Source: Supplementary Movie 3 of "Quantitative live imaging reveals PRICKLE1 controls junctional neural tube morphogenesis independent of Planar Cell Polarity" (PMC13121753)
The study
The authors film living transgenic quail embryos to study how the neural tube forms in the junctional zone between primary and secondary neurulation, and test what the protein PRICKLE1 (PK1) does there.

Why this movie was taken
To look at the whole tissue after lowering PK1. Lifeact-EGFP embryos (cyan, F-actin) were electroporated at about the 1-somite stage with a plasmid encoding a scrambled control miRNA (left pair, "Control") or a miRNA against PRICKLE1 (right pair, "PK1 KD"), upstream of H2B-miRFP670 (magenta), which marks nuclei of electroporated cells; labelling is mosaic. In each pair, left is the merge and right is Lifeact-EGFP alone. "*S7" marks a somite position (presumably somite 7); "PNP" with a dashed outline marks the posterior neuropore. Probably widefield epifluorescence, about one image per 30 min; printed clock 0 to 12.5 h. Scale bars 200 µm.

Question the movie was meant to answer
How do the junctional zone and posterior neuropore change over time in a control and a PK1-knockdown embryo?

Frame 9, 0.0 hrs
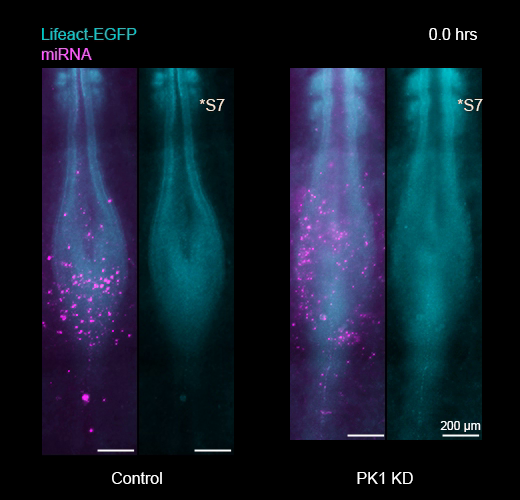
The caudal end of each quail embryo is still an open neural plate, caught between body-building modes. Rostrally, in primary neurulation, the epithelial plate bends and its folds rise and meet, in the chick spine at several button-like contacts, with zippering kept for the posterior neuropore (PMC13680966); F-actin in apical junctions helps drive the bending. Later, secondary neurulation makes the tail's tube from mesenchymal cells. At the junction between them, work in chick indicates that folding is combined with ingression of cells at the node–streak border, and that PRICKLE1, a planar cell polarity protein, is needed there (PMC11620743). The knockdown asks whether this zone can still narrow and close its posterior neuropore when some of its cells lack PK1.

In the control, Lifeact traces crisp folds that lie close together beside the somites, then diverge around a broad spade-shaped plate tapering into the probable node–streak region. Its electroporated nuclei cluster in that caudal plate, where junctional cells probably arise. In the PK1 embryo, the folds stand farther apart at S7 and their edges are less distinct, while electroporated nuclei spread farther rostrally and lie mostly on one side. Both embryos carry the S7 mark beside their youngest distinct somites and their plates are about equally wide (roughly 385 and 365 µm), so the mismatch lies in folding rather than somite stage or plate size. An early knockdown effect, normal variation, focus or targeting could explain it.

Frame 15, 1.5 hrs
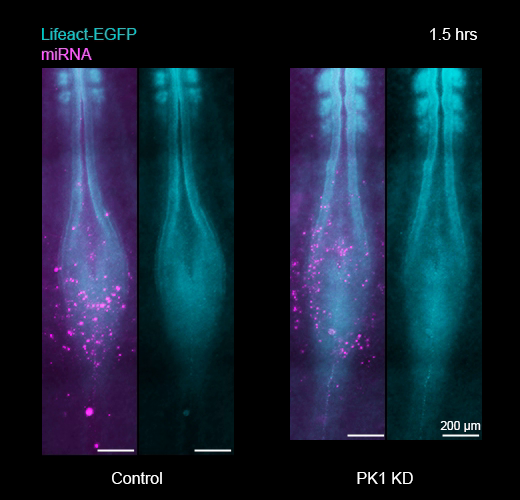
Primary neurulation advances in both embryos, most strikingly in the knockdown. Its neural folds converge beside the somites, so that their crests, about 140 µm apart at S7 at the start, are separated by only a narrow slit there, while the folds farther caudally become better defined and the open plate narrows slightly. Apical actomyosin bending the plate, together with convergence of its cells, probably drives this, though some of the sharpening may be focus. Few electroporated nuclei lie in the closing stretch, so it hardly tests PK1 loss there.

The axis also elongates in both, but not equally. Measured from the somites, the control's caudal plate and its labelled cells move away by about 95–100 µm in 1.5 h, the knockdown's by about 50–70 µm. A further somite pair emerges in the knockdown, so segmentation continues and is, if anything, slightly ahead of the control's. The control, already more closed, narrows modestly as its spade-shaped plate shifts caudally.

The initially wide folds at S7 now look more like a short lag in folding, or a focus difference, than a lasting block. The junctional zone remains open in both embryos.

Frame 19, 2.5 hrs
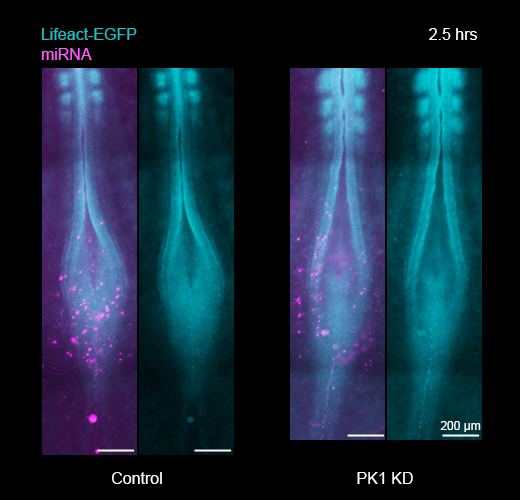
Both embryos keep raising and apposing their neural folds. In the knockdown, the folds now meet at points beside the somites, leaving slender gaps between contacts; this resembles the button-like contacts by which the chick's spinal folds close (PMC13680966), so that mode of closure works here. The folds farther caudally draw inward into a narrower V. The control's folds become nearly apposed farther tailward. The fold with more PK1-miRNA cells moves in about as well as its sparsely labelled partner, so mosaic knockdown has not visibly blocked bending there.

As the folds sharpen, labelled nuclei in the knockdown's midline plate blur, first by 2.0 h and more by 2.5 h; a caudal group beside the streak blurs later. The plate is probably sinking into a groove between rising folds, and the caudal cells may be ingressing, but a focus shift could do the same. The blur does not show cell loss.

Caudal tissue retreats roughly 40–50 µm in both embryos, and another somite pair emerges in the control. Elongation thus continues, with both neuropores open.

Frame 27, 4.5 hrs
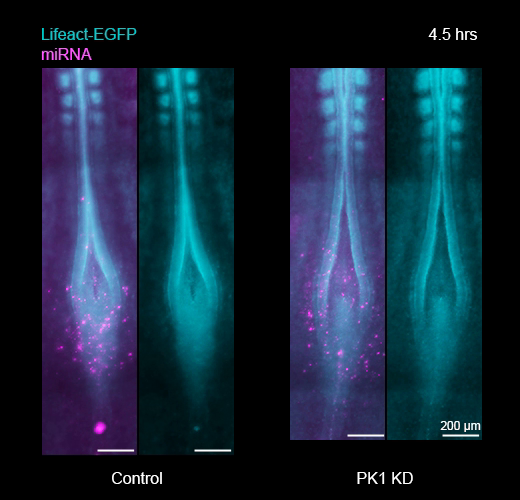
Apposition now runs tailward in both embryos. In the control, the slit beside the somites closes first, by about 3.0 h, and apposition then moves into the former spade-shaped plate, leaving a short V in front of a junctional plate that is still flat and open. In the knockdown, the scattered fold contacts join into one seam, and the meeting point advances roughly 200 µm, so the closure machinery still works rostrally. These views cannot show whether the epithelia have fused.

The junctional zone begins to differ, modestly. The F-actin-rich plate narrows at its widest by about a tenth in the control, to about 305 µm, and by about half as much in the knockdown, to about 330 µm, although the knockdown's inner fold crests sharpen and draw in to about 200 µm apart around a blunt, open base. Fold bending and cell convergence probably drive the narrowing, and weaker convergence after PK1 loss would fit the lag. A younger embryo is a poor explanation, because the knockdown's newest somite pairs appear slightly before the control's.

Elongation is not impaired here: the knockdown's caudal cells retreat about 85 µm against about 45 µm in the control, and both embryos gain a distinct somite pair.

The knockdown's blurred nuclei are crisp again, so focus or changing tissue height explains that blur better than the ingression I suggested.

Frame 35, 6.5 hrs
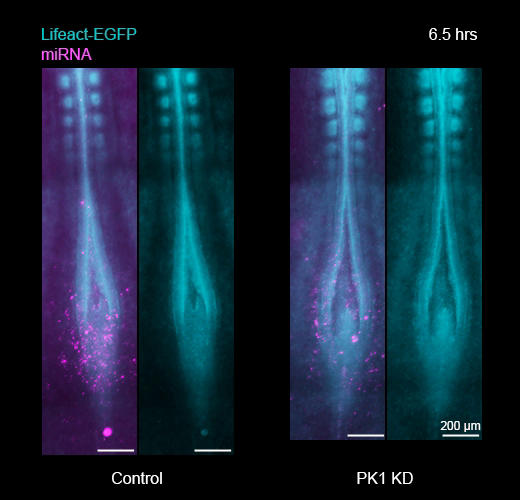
Fold apposition and convergence continue in both embryos, but the knockdown's neuropore closes with a distinctive shape. Its folds draw together along the rostral part of the V, narrowing the gap there by about a quarter. Around the caudal plate the inner crests close by only about a tenth and remain about 180 µm apart, giving the opening a narrow neck and a broad, blunt base. The fold rich in PK1-miRNA cells still moves inward, with labelled nuclei along it, so those cells can take part in elevation. Within the base lies a compact F-actin-rich plate behind the probable node, which is the junctional tissue itself; gutters now separate it from the folds, whose edges begin to flank it.

In the control, the folds close farther around a short V, and the whole F-actin-rich plate narrows by about a fifth, to about 250 µm, against roughly 285 µm in the knockdown. The lag is therefore probably in how the junctional plate narrows or internalises, although mosaic labelling cannot show which cells fail.

The caudal plate retreats about 60–75 µm in the control and about 50 µm in the knockdown, and another somite pair appears in each embryo, so elongation and segmentation persist. With somite formation in step, the slower narrowing looks local to the neuropore, though normal variation between two embryos remains possible.

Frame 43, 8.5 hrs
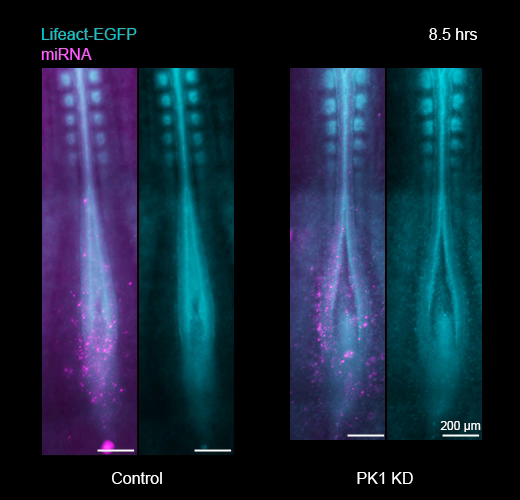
The control's junctional plate is narrowing quickly and starting to be flanked by folds, while the knockdown still has a long, slowly narrowing neuropore. In the control, the folds appose from both sides, reducing the V to a slit roughly 100 µm long, and by 8.0 h their F-actin-rich edges extend as two prongs beyond it along the sides of the still flat plate. The plate's territory loses about a fifth of its width, reaching about 195 µm, and its labelled nuclei draw into a narrower, longer band, consistent with cells converging toward the midline, although ingression could also contribute.

In the knockdown, the meeting point moves about 75–85 µm tailward, outpacing the roughly 35 µm retreat of the plate, so the opening shortens slowly. Its base and its whole junctional territory narrow by only about a tenth, leaving crests about 155 µm apart in a tapered V. Narrowing is thus slowed, not blocked; residual PK1, unlabelled neighbours or fold bending could drive it. The two folds have become unequal: the one rich in PK1-miRNA cells moves in almost as far, but its F-actin-bright edge stops about 175 µm short of its partner's, which runs on beside the plate. Weaker apical assembly there would fit, though tilt or focus could contribute. More labelled nuclei show along this fold, from reporter accumulation or better focus.

Caudal tissue retreats about 50–70 µm in the control but only about 35 µm in the knockdown, which gains no clear new somite pair, so elongation is no longer comparable.

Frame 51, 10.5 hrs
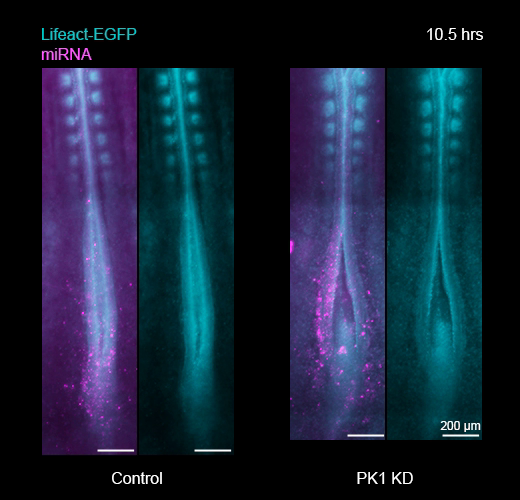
The control's junctional plate is now folding into a groove. From 9.0 h sharp F-actin-rich inner edges outline a trench along the formerly flat plate, extending the visible opening tailward. By 9.5 h the older rostral slit has closed, and the new edges then converge until a slit about 150 µm long remains farther tailward, in a territory now only about 160 µm wide. Labelled nuclei lie along these folds, so control-electroporated cells help build them. Apical actomyosin probably deepens the groove, though ingression cannot be judged here.

The knockdown keeps zippering at about its previous pace. Its meeting point advances about 80 µm while the plate retreats about 35–40 µm, so the neuropore shortens little, and its territory narrows by less than a tenth, to about 235 µm. Its own junctional plate stays flat and F-actin-rich between the folds, with no trench forming along it. The crowded PK1-miRNA fold still apposes its partner rostrally, but beside the plate its F-actin-bright edge remains about 150–200 µm shorter. Together these point to slow folding of the junctional zone rather than a general failure of bending.

Elongation has diverged: the control's caudal tissue retreats up to about 80 µm, twice the knockdown's. The control gains a distinct somite pair, and a faint one emerges in the knockdown.

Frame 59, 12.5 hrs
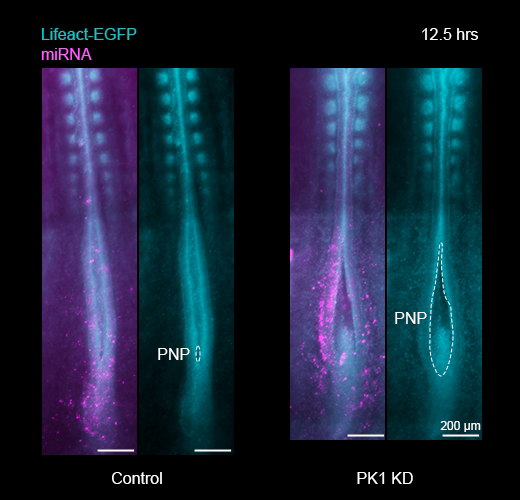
The control's posterior neuropore is almost closed, while the PK1 embryo's remains open across the junctional plate. In the control, the folds meet progressively tailward, leaving an outlined opening about 80 µm long. From 11.0 h a thin F-actin-rich line runs caudally from it, probably a narrow groove where the next stretch is folding. Labelled nuclei flank this region, and the most caudal retreat about 80 µm.

In the knockdown, the visible gap loses about 80 µm rostrally and narrows slightly, while its plate retreats about 35 µm. The outline is still about 730 µm long and 125 µm wide, and it includes the flat F-actin-rich plate between the folds. It begins rostral to the visible gap, so the meeting point I tracked probably marked apposed folds, not a sealed roof. The edge of the PK1-miRNA-rich fold, which had stopped short, now extends caudally as a beaded F-actin line and nearly catches up with its partner, so folding there is late rather than absent.

Both axes keep elongating, the control's about twice as fast; a further faint somite pair may be emerging in it, while the knockdown's faint pair sharpens. PK1 loss probably slows convergence or internalisation of the junctional plate, although one mosaic embryo, whose folds were less advanced at the start, cannot prove this or exclude later closure.

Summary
The quail neural tube closes tailward while the axis lengthens behind it. F-actin-rich folds rise and meet, and the flat junctional plate caudal to them narrows, folds and probably internalises. In the control, folds beside the somites apposed by about 3.0 h. The V in front of the junctional plate shrank to a slit by 8.5 h, but the flat plate behind it was still open; fold edges flanked it by about 8.0 h, a trench formed from 9.0 h, and by 12.5 h only an outlined gap of about 80 µm remained.

The PK1-knockdown embryo began with wider folds at S7, but these met at several points beside the somites by 2.5 h and zippered on, at about 80 µm per 2 h from 6.5 h. Its F-actin-rich junctional territory started as wide as the control's (about 365 and 385 µm) but narrowed more slowly, to about 225 µm against 155 µm by 12.0 h. Its plate stayed flat, and the outline was still about 730 µm long at 12.5 h.

Both axes lengthened and added somites. Caudal tissue moved away from the somites by about 330 µm in the control and 265 µm in the knockdown by 8.5 h, then by about 155 and 75 µm in the last 4 h.

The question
The movie answers this in large part. The control's junctional zone narrows, folds and almost closes, while the knockdown's remains an open plate between slowly converging folds. The difference in width grows from 4.5 to 10.5 h, and 12.5 h shows the unequal neuropores. Rostral closure between 0 and 6.5 h shows that folding is not generally blocked. The two embryos are matched at S7, and the knockdown's next somite pairs appear slightly early, so a younger stage is an unlikely explanation.

The cause is less secure. There is one embryo per condition, their folds differ at 0 h, and electroporation is mosaic and differently distributed. The file's title says knockdown abolishes closure; these 12.5 h show slow, incomplete closure, not whether it would ever finish. This view cannot separate failed convergence from failed ingression, but the study's cell-tracking movies show both reduced: over 3 h, lateral control cells make longer moves while knockdown tracks stay mostly short, and control cells cover more depth in the transverse view.

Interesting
First, the fold crowded with PK1-miRNA nuclei moves inward almost as far as its sparsely labelled partner, but from 8.5 to 10.5 h its F-actin-bright edge stops about 150–200 µm short beside the plate, then extends late. PK1-poor cells might assemble apical actomyosin slowly, while neighbours drag the fold along; tilt or focus could also dim one edge. I am fairly sure of the asymmetry, not the cause. Strictly one-sided knockdown on either side, with PK1 and phospho-myosin staining, would test it.

Second, the F-actin-rich patch at the midline of the knockdown's open neuropore is probably the junctional plate itself. It is present from the start, behind the probable node, where the study's control movie labels the junctional zone; what is abnormal is that it stays flat and exposed instead of becoming a trench. Optical sections, apical-area measurements and basement-membrane staining would show whether its cells fail to constrict, ingress or both.

Third, the knockdown's axis slows after about 6.5 h, moving about half as fast as the control's. Late in the control, caudal tissue also outpaces tissue just rostral to it, so the neuropore region stretches, whereas the knockdown's moves as one block. Junctional cells might feed elongation, or an open plate might resist it; general health could also contribute, as the knockdown's somites form more slowly late on. Confidence is moderate for the slowing, low for the cause. Tracking caudal landmarks in several embryos, with PK1 rescue, would test it.

